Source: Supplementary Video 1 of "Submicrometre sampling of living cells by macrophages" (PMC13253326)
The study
The authors culture mouse bone-marrow-derived macrophages with fluorescent target cells and ask whether, and by what routes, macrophages obtain material from nearby cells, using live imaging, flow cytometry, inhibitors and gene knockouts.

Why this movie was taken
It is a high-resolution live view of one macrophage–target cell interaction. The macrophage expresses membrane tdTomato (red/pink, shown as a see-through surface); the target is a B16-F10 mouse melanoma cell expressing ZsGreen, a bright, stable fluorescent protein in the cytosol (green surface). No drug or antibody treatment is mentioned for this movie. The cells were plated together on fibronectin, spun down briefly, kept at 37 °C for 2 h, then imaged at 37 °C on a confocal with an NSPARC low-noise detector array. It is a single panel: a computed 3D surface rendering of a small region, not raw fluorescence. z-stacks were taken every 30 s; the file has many more frames than that implies, so some may be interpolated (not stated). Clock in min:s, 0:00 to 9:58. Scale bar 1 µm.

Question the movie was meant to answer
What happens over time where the macrophage and the target cell meet, and what becomes of the green material there?

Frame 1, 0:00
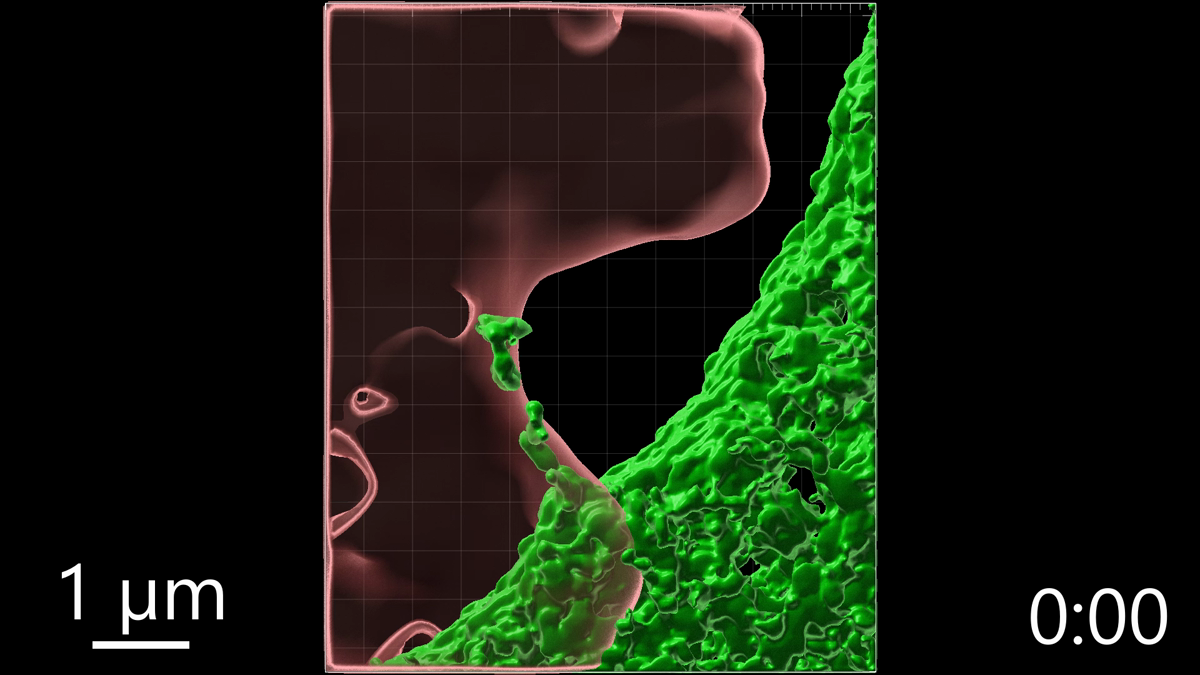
A macrophage meets a living-cell-sized meal here: a B16-F10 melanoma cell whose cytosol is filled with ZsGreen, of which only part lies in the field. Macrophages feel neighbours with actin-driven protrusions and can engulf whole cells or, in other systems, nibble off fragments (trogocytosis). They can also take up shed vesicles or receive material through thin intercellular tubes. Because ZsGreen is stable and cytosolic, it can mark melanoma cytoplasm after it leaves its owner, while membrane tdTomato shows whether macrophage membrane surrounds it. The experiment asks which route operates at the contact.

After 2 h together, the cells are already engaged. The macrophage overlaps the melanoma margin, which shows through its translucent surface, while a second macrophage lobe reaches toward the target across an open gap. From the contact, a slender, beaded line of melanoma cytoplasm follows the macrophage edge for roughly 2 µm, ending in a submicrometre piece that appears separate. These pieces may be material already removed, or parts of a protrusion joined by necks too thin for the rendered surface to capture. Some look partly embedded in the macrophage, but one view cannot establish enclosure. Hollow profiles deeper in the macrophage are probably vacuoles or membrane infoldings, and contain no visible ZsGreen.

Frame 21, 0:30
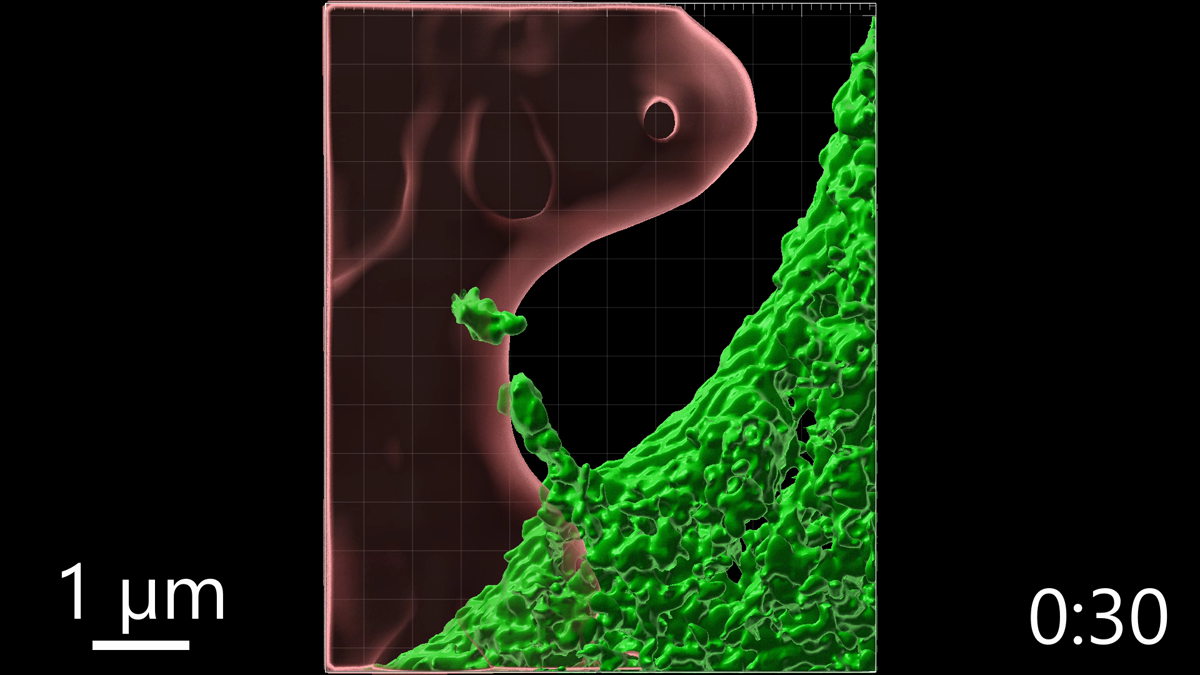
The melanoma cell now has a clear finger of cytoplasm running up along the macrophage edge. The line that was beaded beside the contact has become a thicker process about 1 µm long, joined to the cell body. This supports the earlier idea that those nearer beads belonged to a protrusion with thin necks. The process could be melanoma cytoplasm drawn out by macrophage adhesion and actin-driven pulling, or the tumour cell's own protrusion. The frames do not separate these.

The farther piece still looks detached. It has turned and shifted roughly 0.2 µm deeper over the macrophage, widening its gap from the finger, although a thread too thin to render could still link them. One end projects past the macrophage margin, so complete engulfment is not shown.

The macrophage now covers less of the melanoma margin, and its free lobe has narrowed. Its hollow profiles have also changed, probably through membrane ruffling or vacuole movement. With one step between stacks, the order of these changes is unknown.

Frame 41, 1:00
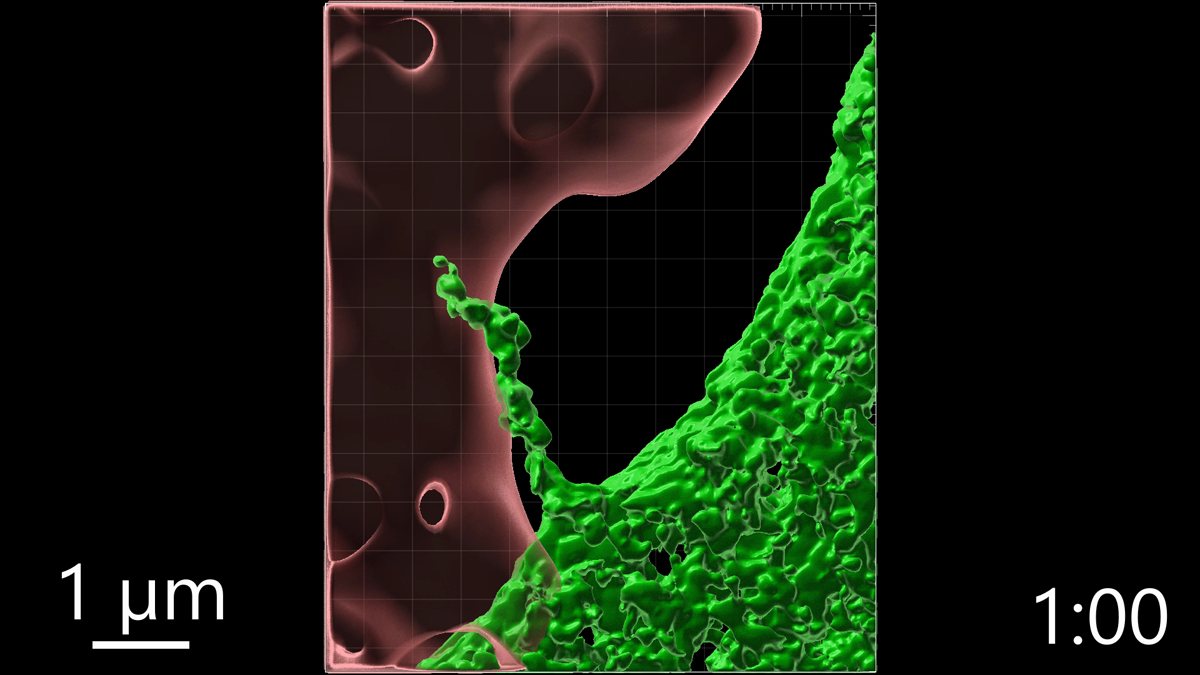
The melanoma cell is now linked to the macrophage by a single thin tether of cytoplasm. The finger and the farther piece form one beaded strand, about 3 µm along its path, that runs from the tumour cell margin up the macrophage edge and bends across it. The earlier reading of that piece as detached now looks doubtful: it was probably the end of this tether, joined by a neck too thin to render. A loose fragment meeting a growing finger remains possible.

The strand crosses the macrophage rim uncovered, but its last 0.5 µm or so, with a small bead at the tip, is veiled by macrophage membrane in the same way as the deeper contact. The tip has thus probably slipped under the macrophage's near surface rather than resting on top of it. Such a shape would fit a membrane tube held and stretched by macrophage adhesion, with ZsGreen pooling between narrow necks, but the melanoma cell could also be pushing it in. One sheet over a tip is not a closed pocket, so uptake is not shown.

The macrophage's lobe and hollow profiles have again been remodelled within one 30 s step.

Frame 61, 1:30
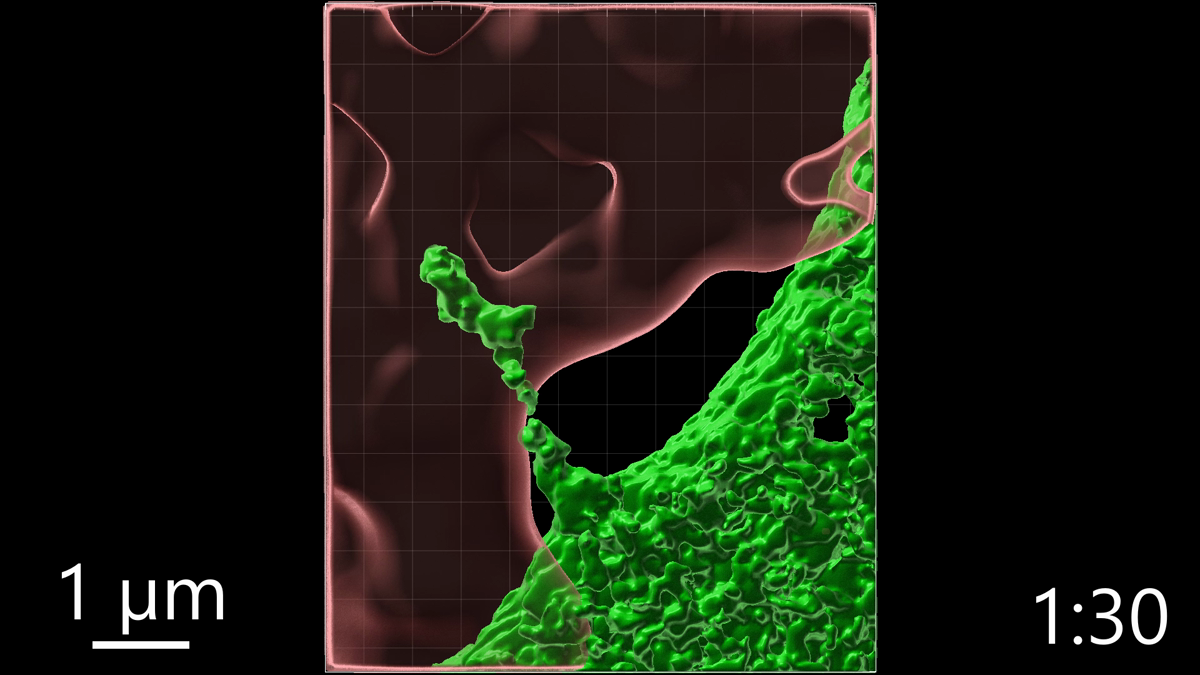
The macrophage has pushed its free lobe across most of the gap and now overlaps the melanoma cell at a second site. Its edge has advanced roughly 1.5–2 µm within one step between stacks, a speed that fits an actin-driven lamellipodium or ruffle, and its membrane veils the melanoma margin there. The remaining space is a small pocket between the two contacts.

Most of the tether beyond its stump now lies under macrophage membrane, yet its tip has barely moved: the macrophage spread over it rather than reeling it in. Its outer part has thickened to about 0.4 µm, while the stretch toward the tumour cell has thinned into beads, with a hairline break above a short stump. Cytoplasm has probably shifted toward the outer end as the neck narrowed, as in pearling before scission. However, an apparent gap here rejoined before, so severing is not established. The outer piece is covered by one sheet of membrane but no rim closes around it, so sealed engulfment is not shown either.

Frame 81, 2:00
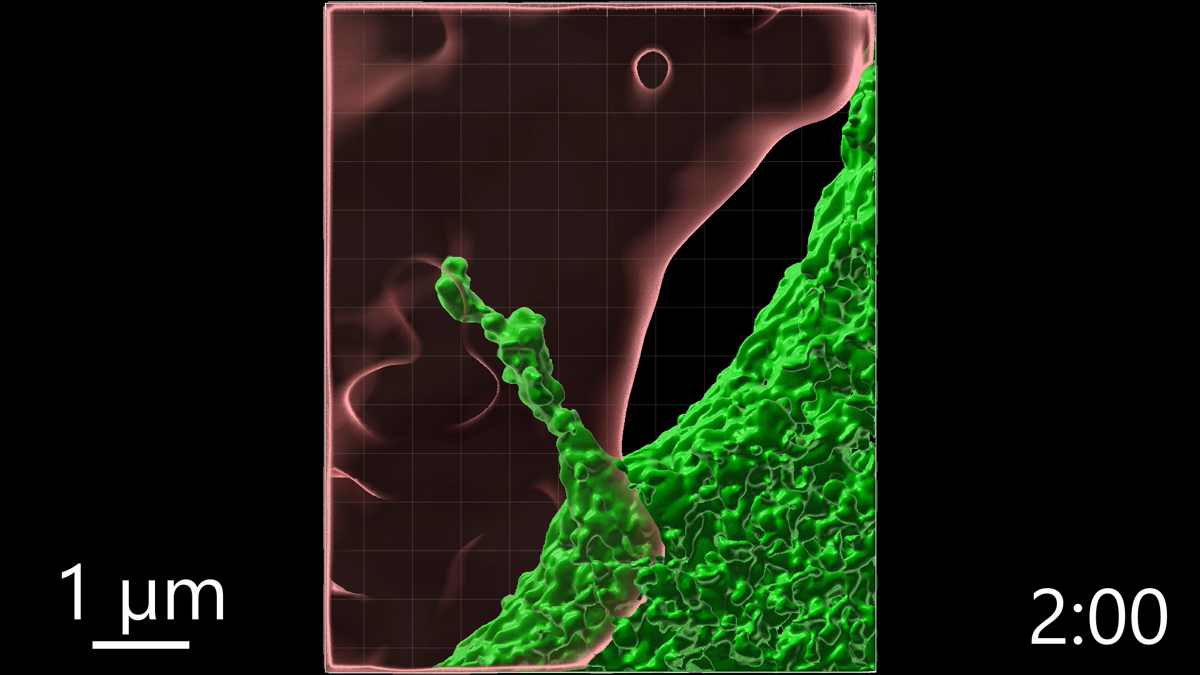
The melanoma tether is continuous again, so the break I read as possible pearling before scission was not a lasting cut. It was either a neck too thin to render or a gap that has since rejoined. The strand now runs about 2.2 µm from a broad, cone-shaped base to almost the same tip position, and its swollen outer part has slimmed. Cytoplasm has probably redistributed along it, fed from the tumour cell, and the nearly fixed tip suggests anchoring to the macrophage.

The macrophage has advanced roughly 1 µm around the tether's root and now veils that base, while pulling back over 1 µm from most of the second contact. Protrusion and retraction side by side fit local actin remodelling, and the first contact is being reinforced.

The tether is now veiled by macrophage membrane from root to tip. Only one sheet covers it where the bare macrophage beside it shows two, near and far, so the strand probably runs between them, inside a groove or fold. Curved membrane profiles also cross and flank the tip and could be a forming cup or pocket. The strand is still joined to the tumour cell and no closed rim surrounds its end, so engulfment is still unproven.

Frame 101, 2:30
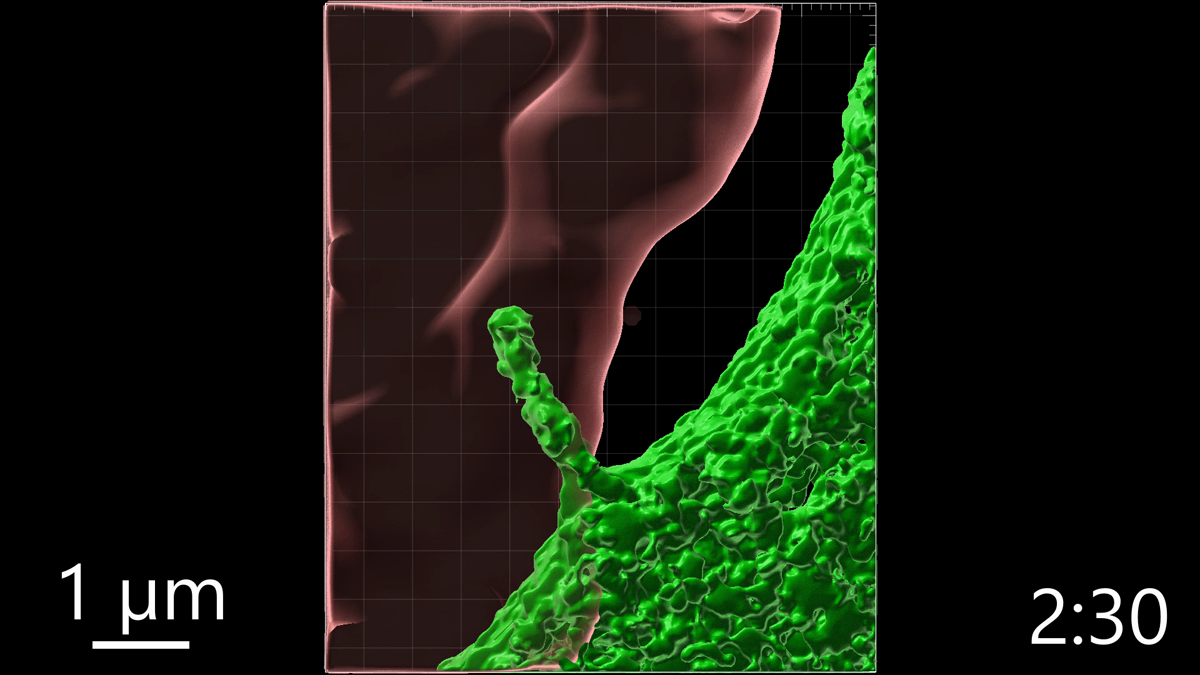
The melanoma tether has shortened while staying attached, so material has still not visibly left the tumour cell. Its tip has moved about 0.7 µm back toward the melanoma cell, and the beaded strand is now a more even rod about 1.8 µm long. Partial recoil under membrane tension after a macrophage adhesion slipped would fit, as would active retraction by the tumour cell. No free ZsGreen remains where the tip was, which argues against a pinched-off end. The broad base has collapsed to a narrow root, probably as cytoplasm flowed back into the cell or out along the rod.

The macrophage is withdrawing too: its lobe has pulled back about 1 µm, opening the second contact, and its veil over the tether's root has receded by over half a micrometre. This corrects my reading of a fixed anchor and a reinforced first contact; both were transient. The curved profiles at the tip have given way to a long fold, so the possible cup did not mature.

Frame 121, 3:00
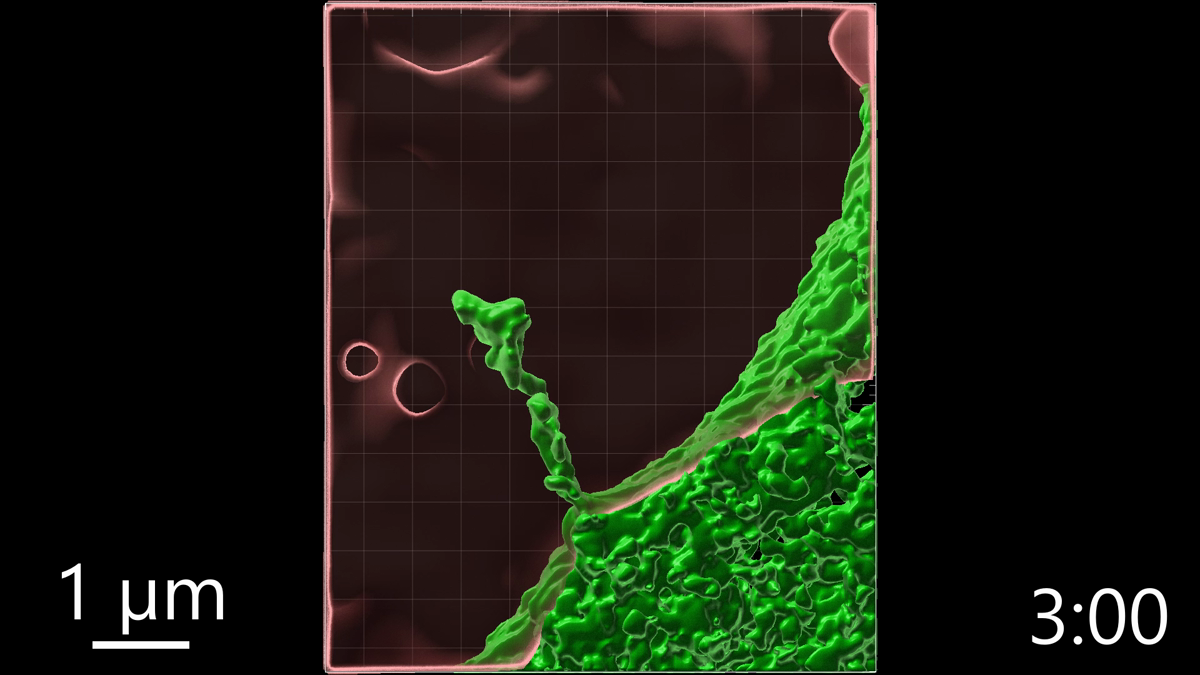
The macrophage has reversed its withdrawal and spread across the whole gap, so it now lines the melanoma margin almost continuously and veils a strip of it up to about 1 µm wide. Its edge moved at least 2 µm in one step between stacks, which fits a fast actin-driven ruffle or lamellipodium, although a thin sheet swinging in from another depth would look similar. The opening of the second contact was therefore brief.

The melanoma tether has lengthened again to about 2.4 µm. Its stalk has thinned into beads with narrow necks, while the outer end has swollen and bent. ZsGreen-filled cytoplasm has probably been pushed or drawn outward, with macrophage adhesion pulling or the tumour cell extending the strand. Attachment persists at a narrow root, so no transfer is shown.

Two round hollow profiles, about 0.4–0.5 µm wide, now lie about 1 µm from the tip. They are probably macrophage vacuoles or macropinosomes, and they hold no visible ZsGreen. A sheet of macrophage membrane veils the whole strand, so it runs beneath the near surface rather than over it, but no rim closes around its end.

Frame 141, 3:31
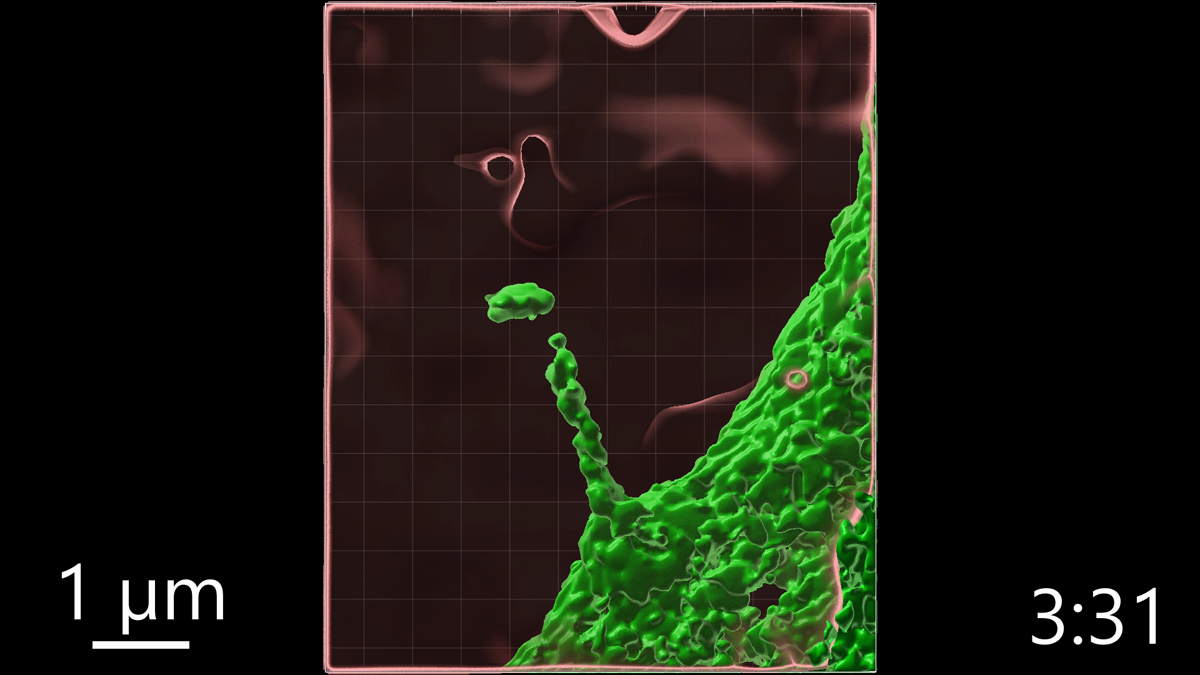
The melanoma tether may now be shedding its tip. Its swollen outer end has become a separate piece of ZsGreen-filled cytoplasm, about 0.7 µm long, with a gap of roughly 0.2 µm from a beaded stalk still rooted in the tumour cell. The stalk ends in a small bead, as expected if a tense membrane tube pearls and its neck pinches. But gaps here have closed before, and a thread too thin to render could remain, so transfer is not yet established.

The macrophage has meanwhile driven its edge about 2–3 µm farther across the melanoma surface, probably by actin-driven spreading, though a sheet at another depth could look similar. The tether's narrow root has broadened into a cone, consistent with tumour-cell cytoplasm or membrane shifting into its base.

The two hollow profiles near the tip are gone; new ones lie about 1 µm beyond the piece, without visible ZsGreen. No distinct macrophage membrane rings the piece, so engulfment remains unproven.

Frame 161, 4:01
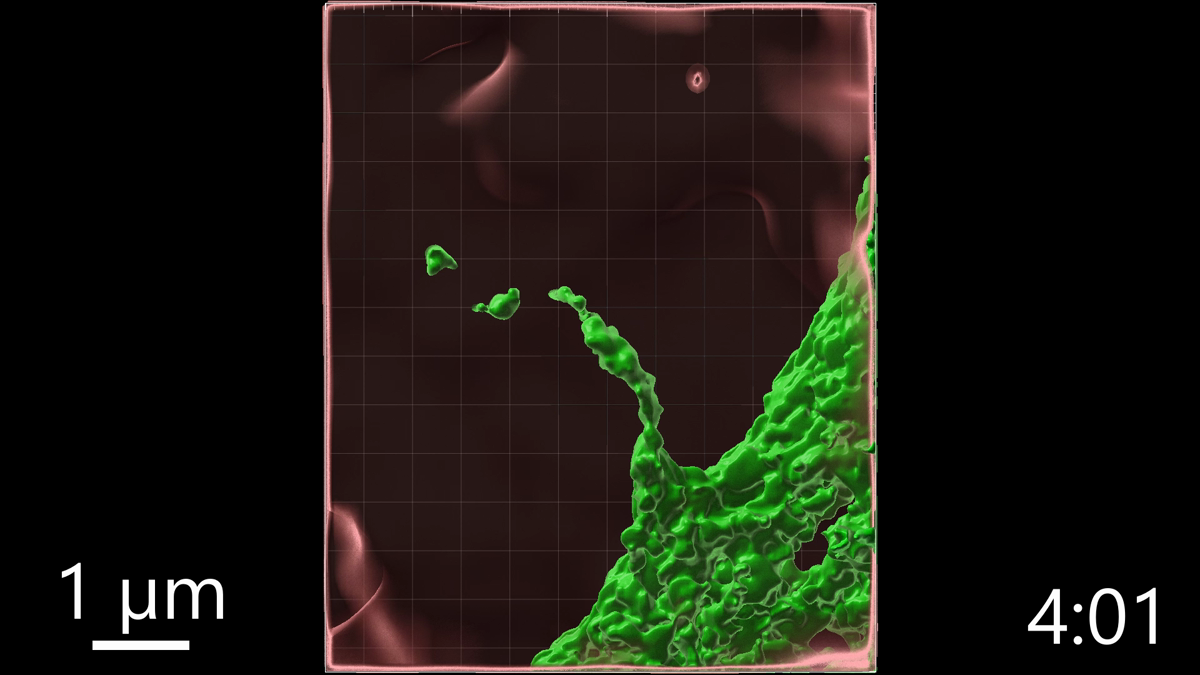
The melanoma tether is fragmenting further: two free-looking pieces of ZsGreen-filled cytoplasm, each about 0.3–0.5 µm, now lie where there was one of about 0.7 µm. The nearer stays close to the old position; the other sits about 0.8 µm farther from the tumour cell. A tail on the nearer piece points toward a small projection on its partner, suggesting that the original piece was stretched and necked in two. The separation has now persisted between stacks, which strengthens the case for shedding, although the aligned pieces could still share a thread too thin to render.

The tumour cell's margin has shifted back by roughly 0.3–0.5 µm and its tether root rises into a cone, while the stalk tip has advanced outward. That fits tension between melanoma retraction and macrophage adhesion, though cell drift could contribute.

The macrophage has closed its remaining visible opening and now spans nearly the whole view. Its membrane forms no distinct ring around either piece, so sealed uptake is unproven.

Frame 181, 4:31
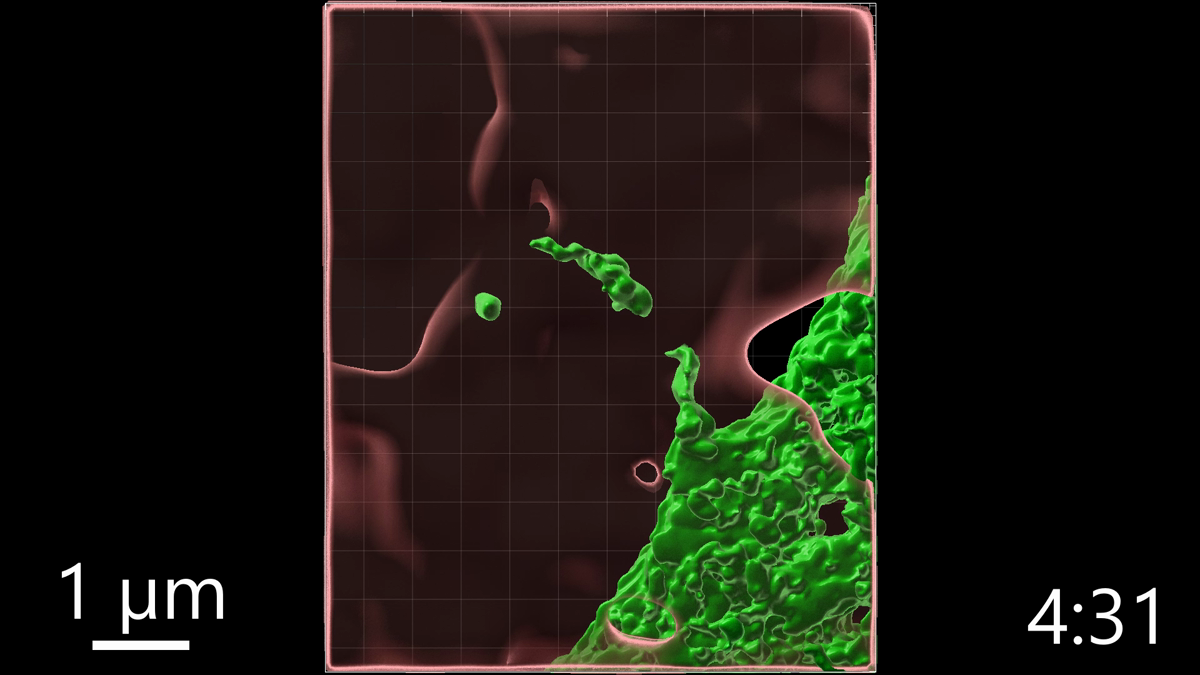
The melanoma tether now appears to have broken along its shaft, leaving a far larger piece of ZsGreen-filled cytoplasm apparently free than before. The outer strand, about 1.4 µm long, lies roughly 0.4 µm beyond a rooted stump with a hooked tip. The gap falls near the thin neck below the swollen segment, where tension would favour scission. The strand has swung by several tenths of a micrometre away from the tumour cell, while that cell's margin has retreated by only about 0.1–0.25 µm low on the flank and hardly at all higher up. Most of the separation therefore comes from the strand, probably carried by the moving macrophage, rather than from the tumour cell pulling back. A thread too thin to render remains possible, since an earlier gap rejoined.

Of the two smaller pieces, one compact bead about 0.3 µm wide remains; the other may have fused with a neighbour, moved or fallen below the rendering threshold.

The macrophage has reopened a gap about 1 µm wide beside the melanoma cell, so its near-complete coverage was brief. A membrane pocket now sits at the strand's outer tip, perhaps an early cup, but it does not enclose the strand, so internalization is still unproven.

